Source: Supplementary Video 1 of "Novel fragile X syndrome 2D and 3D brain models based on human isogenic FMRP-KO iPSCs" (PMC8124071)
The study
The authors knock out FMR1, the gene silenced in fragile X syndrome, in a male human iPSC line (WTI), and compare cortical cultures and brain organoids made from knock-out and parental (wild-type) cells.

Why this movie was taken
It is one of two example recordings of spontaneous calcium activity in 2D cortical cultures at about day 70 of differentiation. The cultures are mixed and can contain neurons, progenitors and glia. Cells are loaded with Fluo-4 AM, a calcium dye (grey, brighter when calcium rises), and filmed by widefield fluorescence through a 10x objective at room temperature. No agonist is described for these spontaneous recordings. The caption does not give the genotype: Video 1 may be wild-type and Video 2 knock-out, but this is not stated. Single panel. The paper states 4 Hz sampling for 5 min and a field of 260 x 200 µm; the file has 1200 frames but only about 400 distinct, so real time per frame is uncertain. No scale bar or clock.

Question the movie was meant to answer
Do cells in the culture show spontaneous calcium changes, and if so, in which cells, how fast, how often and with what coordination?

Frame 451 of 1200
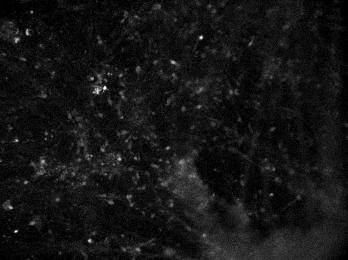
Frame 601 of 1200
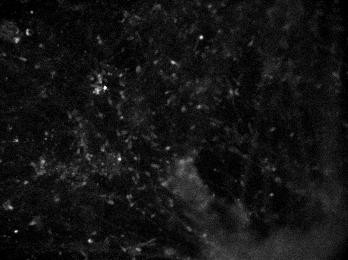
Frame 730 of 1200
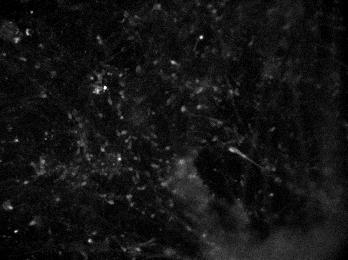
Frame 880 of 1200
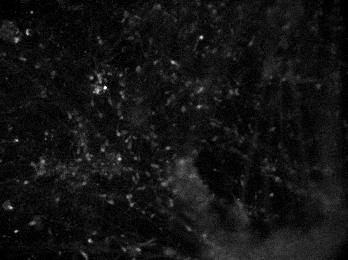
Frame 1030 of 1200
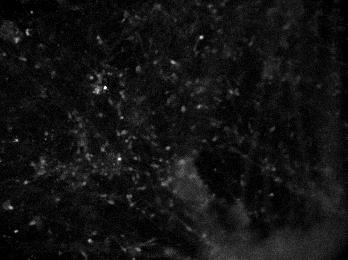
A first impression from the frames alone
The same cell carries its slow calcium signal in opposite directions in two successive events. Seen: near frame 617 the soma rises first and the process follows about 12 frames later. Near frame 743 the process is already lit and the soma follows near frame 755. Established: a thin compartment fills faster than a soma because of its surface-to-volume ratio, but that effect would give the same order each time. Inference: the cell has at least two trigger sites and a regenerative medium, probably IP3-sensitive ER, between them, so its calcium is not a plain readout of somatic firing. A second cell's process overlying this one is the main alternative.

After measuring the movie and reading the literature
Calcium waves sometimes reverse within one cell
In human stem-cell-derived brain cultures, most elongated cells sent slow calcium waves the same way each time, but a few sent them from body to fibre in one event and from fibre to body in another.

What was not testable comes first: no drugs, no staining of the filmed cells and no fast recording exist, so the cause of these waves is open.

The reported reversal is real in the named cell, 2 of 2 large events. In the first, the soma half-rises at frame 615 and more distant points of the upper process follow, to 626 and then 646. In the second, the far process rises at 733-737 and the soma follows at 754. Process minus soma is +6.3 frames (95% CI 5.2-7.3), then -7.3 (-8.2 to -6.6). The centreline agrees to about 0.25 px over most of the process, which argues against a second cell on top; drift and saturation are excluded. A single trigger with faster filling of thin processes would give one order.

The first reader missed a fainter lower process. It lights 15-20 frames before the soma in event 1, so that wave enters from below and leaves above. It also lights early in event 2. Near frame 130 it lights with only a small soma signal.

Reversal is not the rule. Among elongated cells with at least two directional events, 2 of 18 reversed (1 of 2 in Video 1, 1 of 16 in Video 2) and 16 kept one direction. Hand checks add two that the screen missed: (236,201) in Video 1 and (155,71) in Video 2, the latter at -9.4, +12.6, -9.0 frames. So four cells over two videos show it. The genotype of each video is unknown, and nothing is attributed to FMRP.

Seen: a front that moves along the process and can start at different ends in a few cells; in (236,201) it holds a near-constant speed in one event and dies inside the cell body in another. Inferred: an excitable calcium store carries it. Day-70 staining shows elongated GFAP-positive cells in both genotypes, but also MAP2 neurites, so identity stays open. Speed is about 3.5-7 µm/s on the stated field, or about 12-23 µm/s if the full camera chip was binned (inference).

The source paper gives one trace per cell and no direction in the text and figures examined. The nearest opened paper, PMC11089000, describes conditional spread from astrocyte process to soma with failures. What is left is same-cell reversal in a minority of cells in a human culture: a new case of a known kind. Its use is a caution that the somatic trace of a slow cell need not show where the wave began.

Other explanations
1. Two overlapping cells: about 8%. For: widefield 10x and visible crossing fibres, one near y=110 on the lower process. Against: same ridge to about 0.25 px (y58-82) and a continuous front into the soma.
2. Thin process filling faster with one trigger: about 2% for cell 1, since it predicts a fixed order. A fixed start point does fit the 16 of 18 non-reversing cells.
3. An external transmitter or ATP front arriving from different sides: about 12%. For: neighbours light in sequence. Against: the front follows a curved process at near-constant speed in (236,201). It could still trigger each wave.
4. Action-potential firing alone: under 3% for the slow component; as a trigger it is not excluded.
5. Drift, saturation, compression or scatter: under 2%.

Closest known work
Nearest opened: PMC11089000 (passages), mouse hippocampal astrocytes in vivo. Same: calcium spreads from process to soma over seconds, conditionally, with events that fade before the soma. Differs: no same-cell reversal in the passages read. Left as new: same-cell reversal in a few elongated cells of a human iPSC culture.
PMC8806189 (passages): Müller glia stalk and process compartments; no reversal in passages read.
PMC8706707 (passages): zebrafish radial glia, directional waves across many cells, starting in somata.
PMC4771444 (not in the open collection): recalled from memory as bidirectional radial calcium activity in cortex; an unverified lead that could remove the remaining novelty.
PMC6284150 and PMC6482266: abstracts only, models.

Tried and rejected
- First map-correlation screen: 10 of 19 cells in Video 1 and 8 of 66 in Video 2 flagged, but many Video 1 hits were round spots or neighbours. Replaced by the stricter end-to-end screen of elongated cells: 9 elongated multi-event cells in Video 1 (2 testable) and 52 in Video 2 (37 testable). Of these 39, 2 reversed, 16 kept direction, 21 lacked two directional events.
- A wider-window latency map merged neighbours and was dropped.
- The idea that reversal is common in these cultures is rejected by the 16 of 18.
- Wave leaving upward and returning as event 2: untestable, other structures overlap near y 42.
- Contact transmission from a crossing fibre near (237,108): compatible timing, unproven.
- A general gating claim: dropped, only 3 lower-process episodes in one cell.

